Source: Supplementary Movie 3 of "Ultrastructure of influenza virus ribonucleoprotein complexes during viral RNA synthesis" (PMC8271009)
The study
The authors purify ribonucleoprotein complexes (vRNPs: viral RNA, nucleoproteins and polymerase) from influenza A/Puerto Rico/8/34 virions, let them make RNA in a tube, and examine the complexes by high-speed atomic force microscopy (AFM) and cryo-electron microscopy.

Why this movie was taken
It is part of the tests of whether RNA attached to vRNPs is single- or double-stranded. The sample is a vRNP with RNA that the authors class as looped. After RNA synthesis with the primer ApG, the J2 antibody against double-stranded RNA was added in the tube (1 µg/mL, 2 h, 4 °C), and the sample was then imaged on mica in buffer. No cells and no fluorescence: this is a single-panel topographic image made by a tapping probe, in which brighter should mean taller (no height scale is given). Scan area 300 × 300 nm; stated observation period 9 s; the methods give two images per second. No clock or scale bar is visible in the frames supplied.

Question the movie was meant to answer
Does the anti-dsRNA antibody bind the looped RNA attached to the vRNP, and if so, where?

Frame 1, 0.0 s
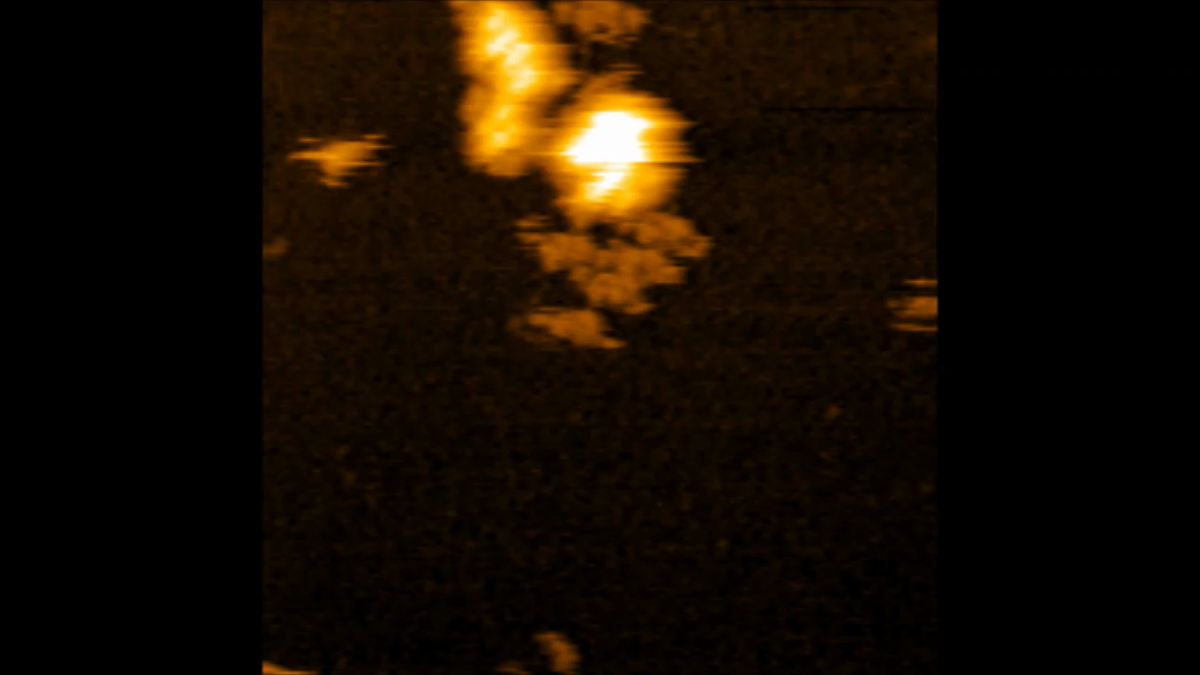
Influenza packages each negative-sense genome segment as a vRNP: nucleoproteins coat the RNA, which folds back on itself into a double-helical rod, with one polymerase holding both RNA ends. Normally the polymerase reads the template as it threads through its active site, and nucleoprotein stays with or returns to the template. Here ApG primed that synthesis in the tube, before imaging. J2 grips the minor groove of double-stranded RNA, needs about 14 base pairs for robust binding and ignores single strands [PMC12816604], so its binding would suggest that product has paired with template stripped of nucleoprotein, although a self-folded strand could also offer a duplex.

The complex already lies on mica with antibody added, so any binding during the incubation preceded this frame. A rod running out of the scan area carries oblique ridges, consistent with helically wound nucleoprotein. Beside it sits a taller, compact mass, probably a deformed vRNP, since vRNPs carrying looped double-stranded RNA lose their helical form [PMC12548412]; whether rod and mass are one complex is unclear. Below the mass spreads a much lower, lumpy patchwork, with a separate low piece just beyond. A second low patch of similar height lies past the mass at the scan edge, joined to it by a faint thread about 9 nm long that could be RNA. In the study's movies without antibody, looped RNA is a thin strand with no such crowd of lumps, so J2 on the loop is plausible here. Isolated particles on the mica do not decide it, because similar ones lie around antibody-free vRNPs.

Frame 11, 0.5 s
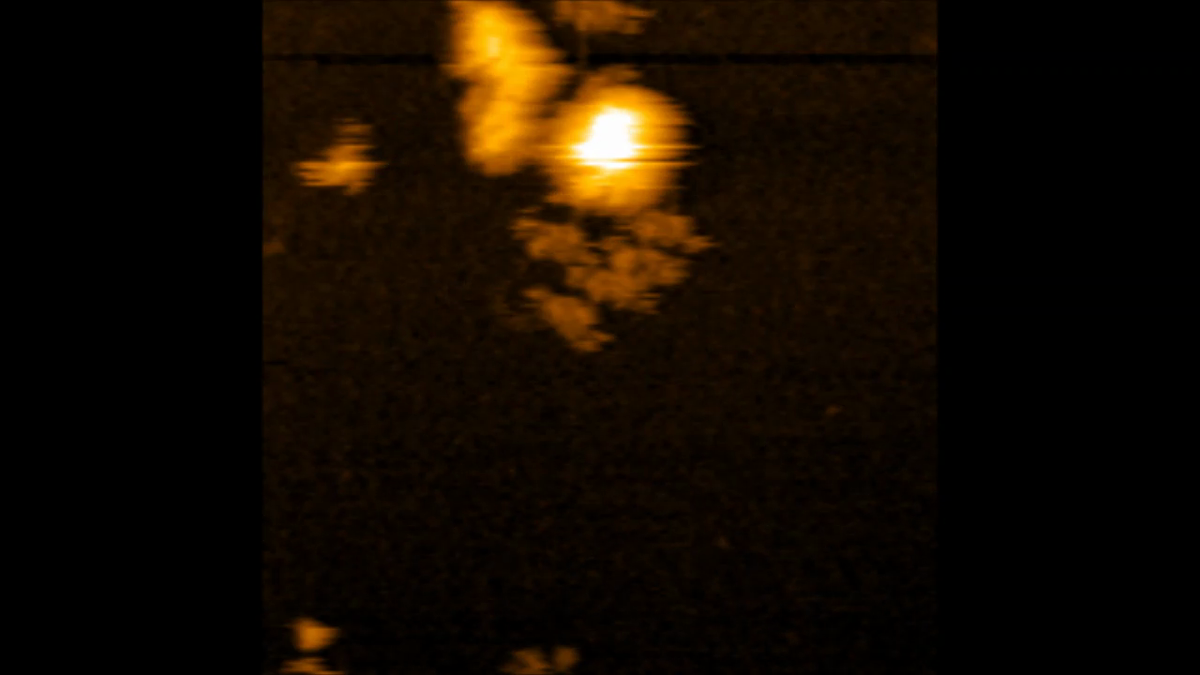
The low material beside the compact mass is flexible but stays put, as it would if tethered to the complex or weakly adsorbed on mica. Over half a second its lobes shift by several nanometres: gaps open within the patchwork, and the separate low piece swings to a steeper angle, by about 20°, without leaving. Thermal motion, with some pushing by the probe, is enough to explain this; nothing here shows RNA synthesis. A faint, much lower arc is now just traceable along the outer side of the separate piece, the first hint of a bare strand in the network. The central lobe has a pit about 5 nm wide. The lobes are roughly the size expected for an antibody broadened by the tip, so J2 clustered on looped RNA is plausible, but folded RNA or released nucleoprotein could look similar.

Particles on the open mica behave differently. One at the edge of the area is no longer seen and another is newly seen near a corner, suggesting loosely held protein, while a third stays but changes outline.

The rod lies 3 to 5 nm farther from the mass, which holds its position. The rod's ridges are fainter, more likely through changed probe tracking than nucleoprotein loss, since its outline persists.

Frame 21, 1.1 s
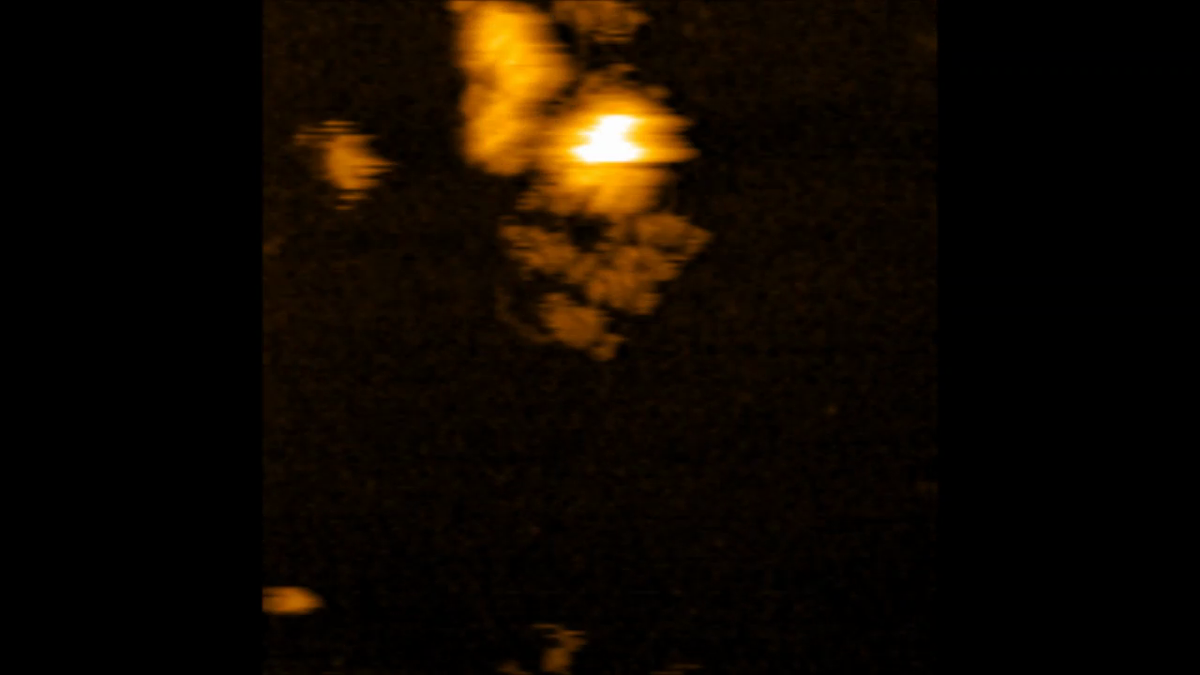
The thin strand beside the separate low piece becomes clear, and it looks like bare RNA. It is much lower than the lobes and curves for roughly 30 nm along the outer side of that piece, where half a second ago only a fainter arc could be followed. It is probably now held still enough for the probe to trace it, rather than newly made. If it is RNA, the taller lobes carry something more than a naked strand, which favours J2 on the loop, though leftover nucleoprotein or folded RNA would also add height. Whether it joins the lobes to the vRNP cannot be traced.

The lobes stay clustered while one side of the patchwork moves outward by 5 to 6 nm, widening the gap next to the compact mass, as in a flexible tethered network. The pit in the central lobe persists, so it is a real space, not noise in one scan. The mass's outline steps abruptly along one scan line, so its apparent narrowing may be a jump or lost tracking. Particles on the open mica again shift or change outline, consistent with weak adsorption.

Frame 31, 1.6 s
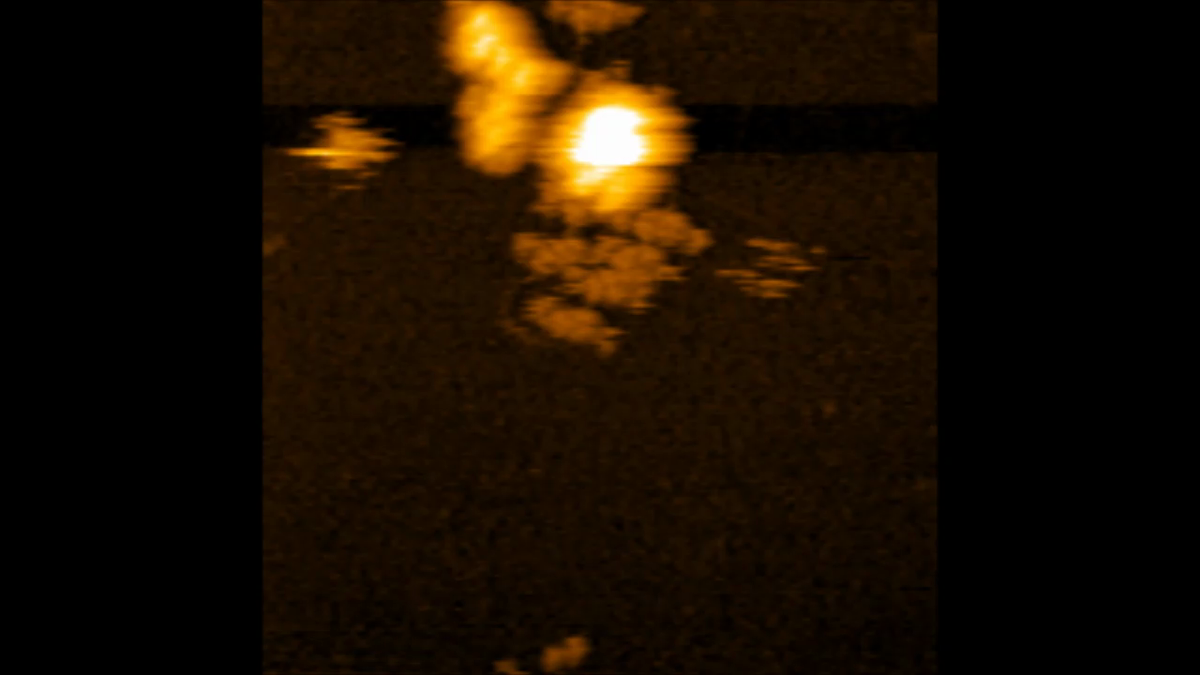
A weakly held particle, possibly a free J2 antibody, now turns up on the mica beside the patchwork. It appears as broken streaks with blank lines between, as expected if it hops or rocks while the probe crosses it. It could have come from solution or slid along the surface; the main lobes are all still present, so there is no sign that one of them left. The lobes look about as tall but keep smoother outlines, so they are held better, which fits J2 anchored on the loop without proving it.

The lobe that had moved outward is back by about 6 nm and the gap by the compact mass has largely closed, so the network fluctuates about its attachments rather than unravelling. The separate piece stretches toward the thin strand, now only partly traceable, probably because that strand moves too.

The rod's oblique ridges are clear again and the mass is rounder, supporting poor tracking earlier rather than nucleoprotein loss. The rod bends: its far part swings about 6 nm away from the mass while its near end stays put, so the nucleoprotein helix behaves as if it can flex. Background level shifts make height comparisons with the previous frame unsafe.

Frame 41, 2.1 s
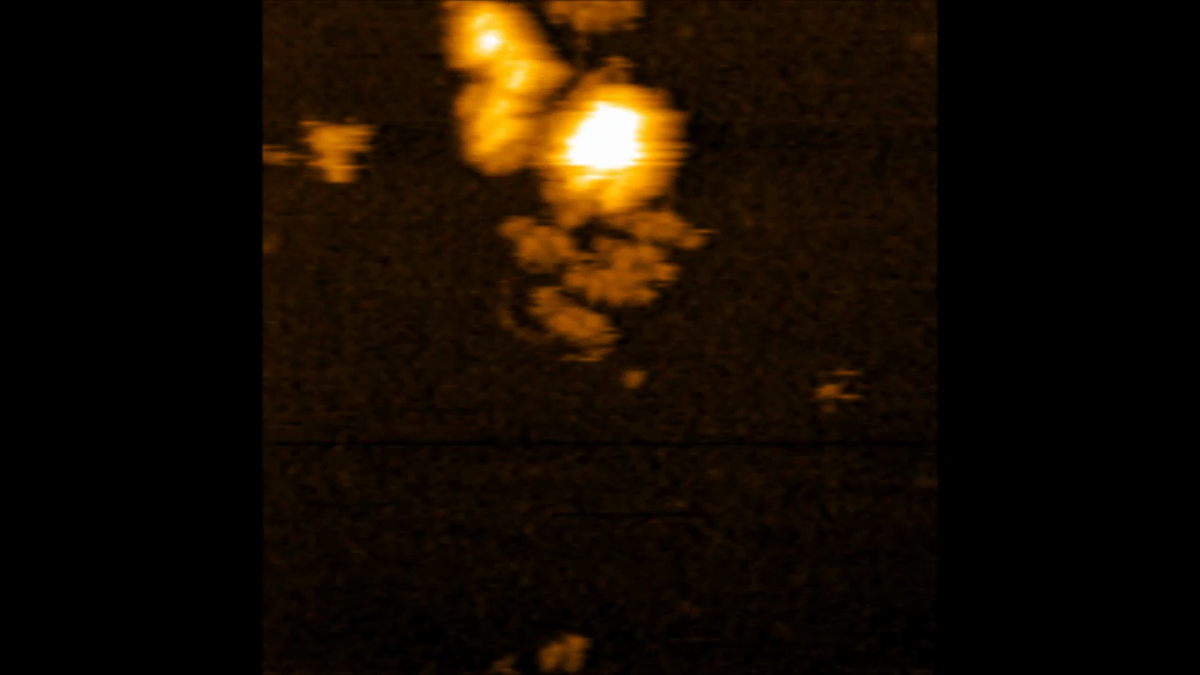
The thin strand is again traceable along the outer side of the separate low piece, curving for about 30 nm in nearly the same place as at 1.1 s. Its return supports a real, flexible molecule, probably RNA, that the probe follows only when it lies still on the mica. It remains much lower than the lobes, consistent with bare RNA beside parts carrying antibody or other protein, but its duplex state and its link to the vRNP remain unresolved.

The patchwork loosens again: the lobe nearest the strand pulls away from the central one and changes shape, yet none is lost. Lobes that part and close while staying together fit several bulky units, possibly J2, on a flexible tether.

The loosely held particle has left its place beside the patchwork, whereas the lobes stay. A smaller streaky one about 60 nm away could be the same molecule or another. A compact spot about 10 nm wide also appears just beyond the separate piece, perhaps free protein or a mobile part of the network.

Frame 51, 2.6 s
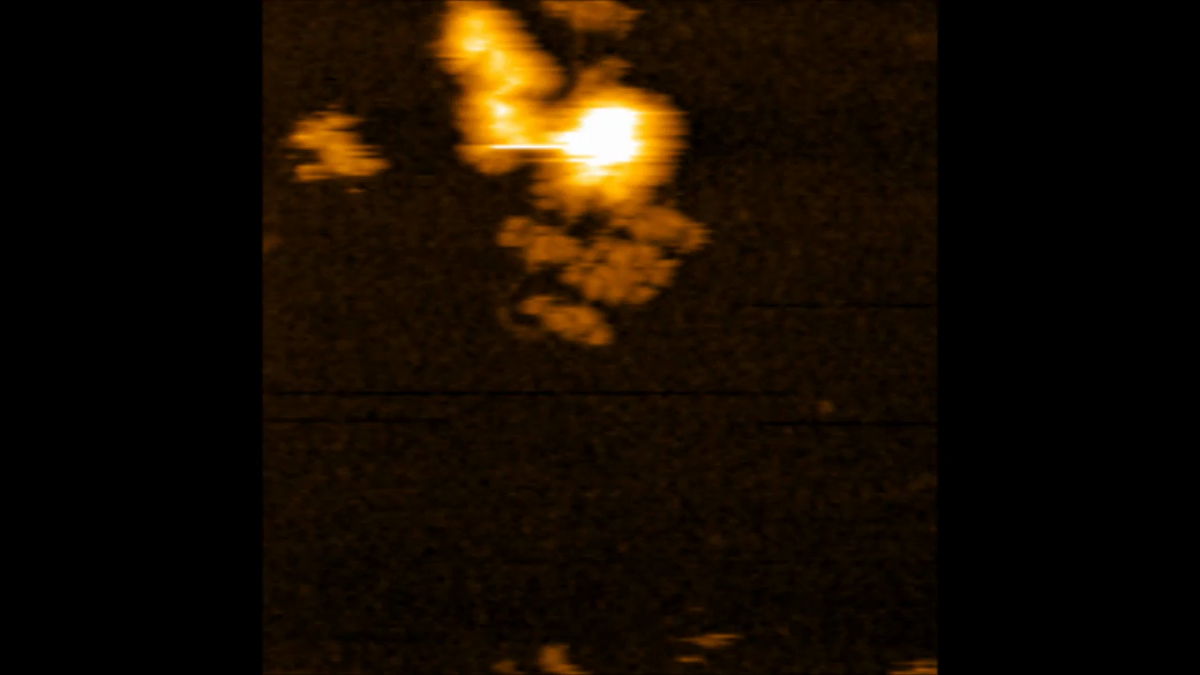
The low network draws together again without losing a lobe, as expected if its bulky units sit on a flexible tether. The outermost lobe of the patchwork again touches the central one. The separate piece becomes more compact, while its inner end reaches about 7 nm closer to the thin strand.

That strand now bends more tightly around this end, and a fainter trace continues from it toward the patchwork. If real, this trace suggests that one RNA links the separate piece to the lobes, with J2 or other protein on parts of it, but it is near the background and no link from these lobes to the vRNP can be followed.

The compact spot beyond the separate piece is gone, so it was probably mobile protein. The distant streaky particle has also left, exposing a faint fixed dot on the mica that has been there since the first scan, and new streaks appear elsewhere, fitting weakly held protein.

The rod and mass now seem joined. A tall flash along one scan line suggests the probe overshot or dragged material there, but the valley between them stays raised away from that line, so closer contact is likely as the rod bends.

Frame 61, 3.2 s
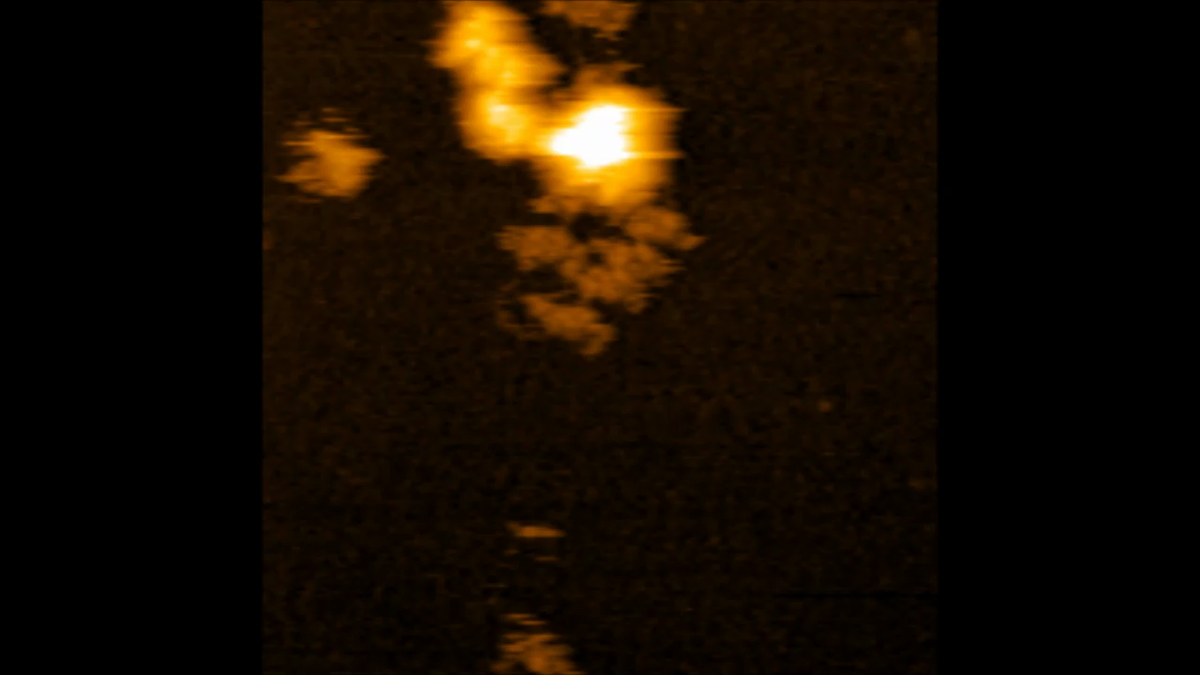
The looped network keeps fluctuating without coming apart, and its bulky units remain held near the vRNP. The outermost lobe, which had a knob and a body at 2.6 s, is now one ragged patch about 30 nm long. It still touches the central lobe, and a gap of several nanometres opens where they meet. One antibody turning or folding could do this, as could two neighbouring units closing up, so J2 on the loop remains likely rather than shown.

The thin strand is still traceable as a tight hook around the inner end of the separate piece, enclosing a dark space a few nanometres wide, as expected of flexible RNA lying against a bulkier body. The possible link to the patchwork is no clearer.

The rod and mass still appear joined without the tall flash, so real contact is more likely, though tip broadening could bridge a narrow gap.

On open mica, streaky particles vanish and others appear, while the faint dot stays put, unlike loosely held protein.

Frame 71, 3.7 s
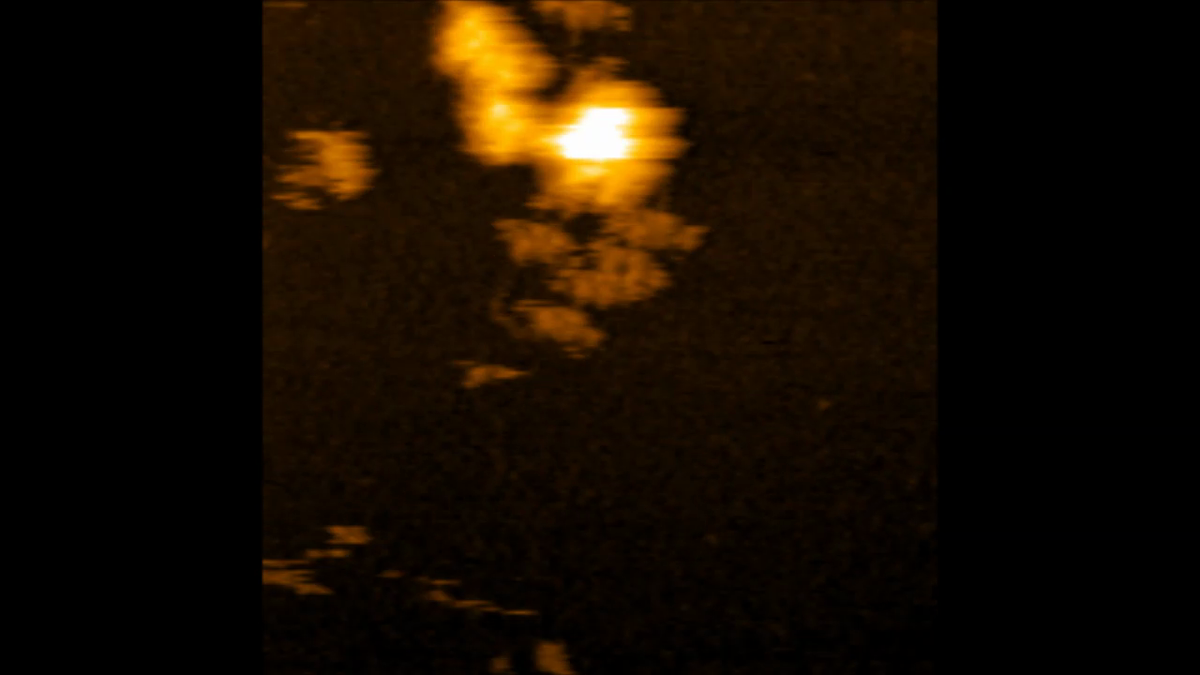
The looped network keeps rearranging around its attachments without visibly losing a bulky unit. The outermost lobe pulls back to leave only faint material between it and the central lobe, which spreads around a pit about 5 nm wide. That pit lies where one was seen at 0.5 and 1.1 s, so it is a recurring feature of this unit: the space between two packed J2 antibodies, between the arms of one, or inside a small RNA loop. The separate piece loses its hooked end, probably by folding back. Beside it the thin strand stays traceable for about 20 nm in the same place, so it appears to be held locally.

Mobile protein behaves very differently. A short streak appears about 30 nm from the separate piece, possibly a passing antibody. On the open mica, far from the vRNP, streaks step sideways over roughly 100 nm, as one particle would if it slid or was pushed within tens of milliseconds, though several particles could look the same. That contrast supports attachment of the lobes, but does not identify them as J2. The rod and mass still appear joined.

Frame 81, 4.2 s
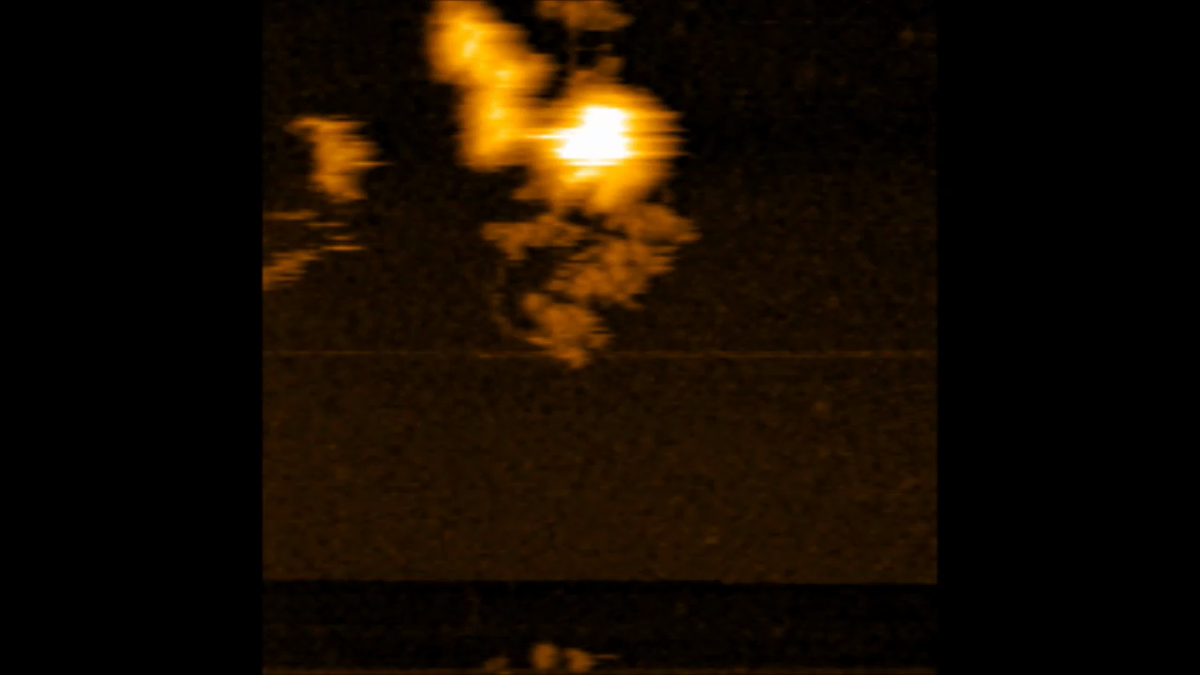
The thin strand now links two of the bulky units, the best sign so far that a loop of RNA runs through the network. It can be followed faintly for about 40 nm, from just below the outermost unit around to the base of the separate piece, roughly its earlier path but longer. With the central lobe on the other side, it nearly encloses an open space, as a loop would if J2 or other protein covered only parts of it. The upper end is near background, so the join is probable rather than shown.

The separate piece regains an inner knob and turns to a steeper angle, supporting folding rather than loss at 3.7 s. The outermost lobe flattens toward the base of the mass, closing the gap there, and the pit in the central unit becomes shallow, as if its walls moved together.

The short streak by the separate piece and the distant streaks are gone, while new streaks appear beside the large particle on open mica, again fitting weakly held protein. The rod is now at its most bent, its far part about 16 nm from where it began, while its near end touches the mass; slow drift accounts for only about 5 nm of this. A flexible nucleoprotein helix could bend this way, though the probe may push it.

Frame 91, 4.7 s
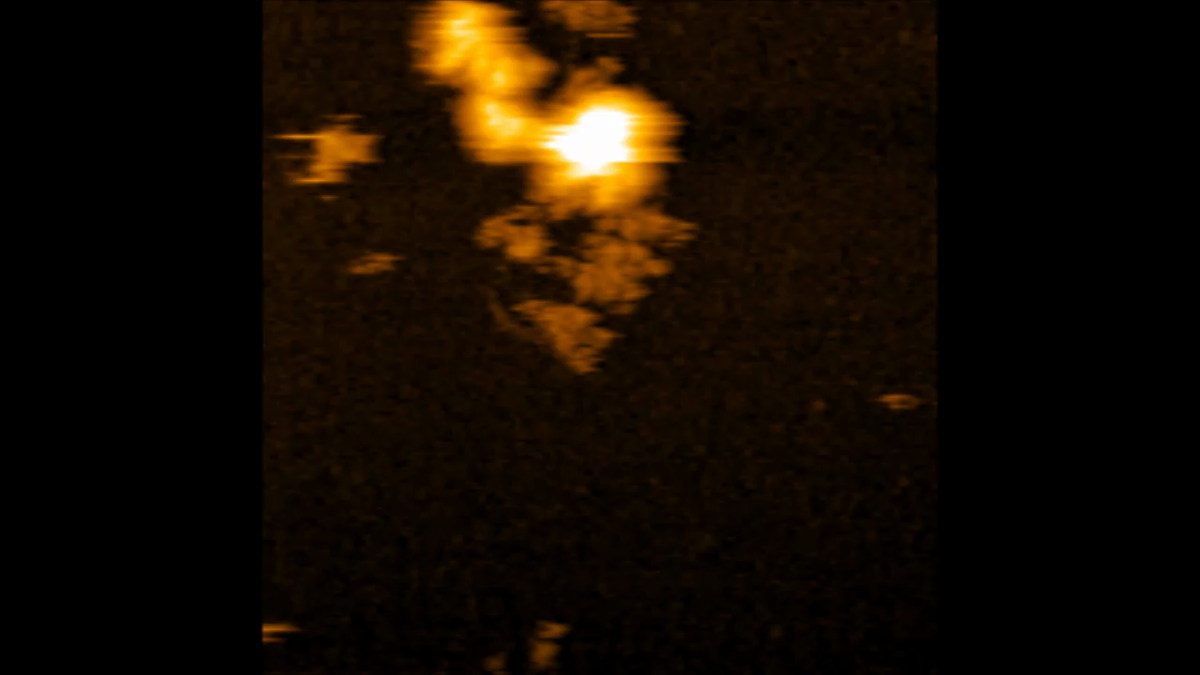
The outermost bulky unit lifts away from the base of the compact mass and gathers itself up, which is what a flexible, multi-part body such as J2 on a slack tether could do. Flattened over about 40 nm at 4.2 s, it is now about 30 nm across, with an open space of roughly 15 nm between it and the central unit. One compact spot within it stands taller than any other low unit in this scan, as if an antibody arm had stood up or folded over another part, or a second protein had briefly settled on it. Only a narrow arch near the mass and faint material lower down still bridge toward the central unit, so the contact closed at 4.2 s was temporary.

The thin strand keeps its place beside the separate piece for about 25 nm, but its upper stretch cannot be followed. The link to the outermost unit therefore remains unconfirmed, perhaps because that RNA has lifted off the mica. The separate piece loses its inner knob again, consistent with repeated folding.

The rod, still strongly bent, now runs more broadly into the mass, strengthening the case for contact. On open mica, streaks vanish and others appear, while the faint dot persists.

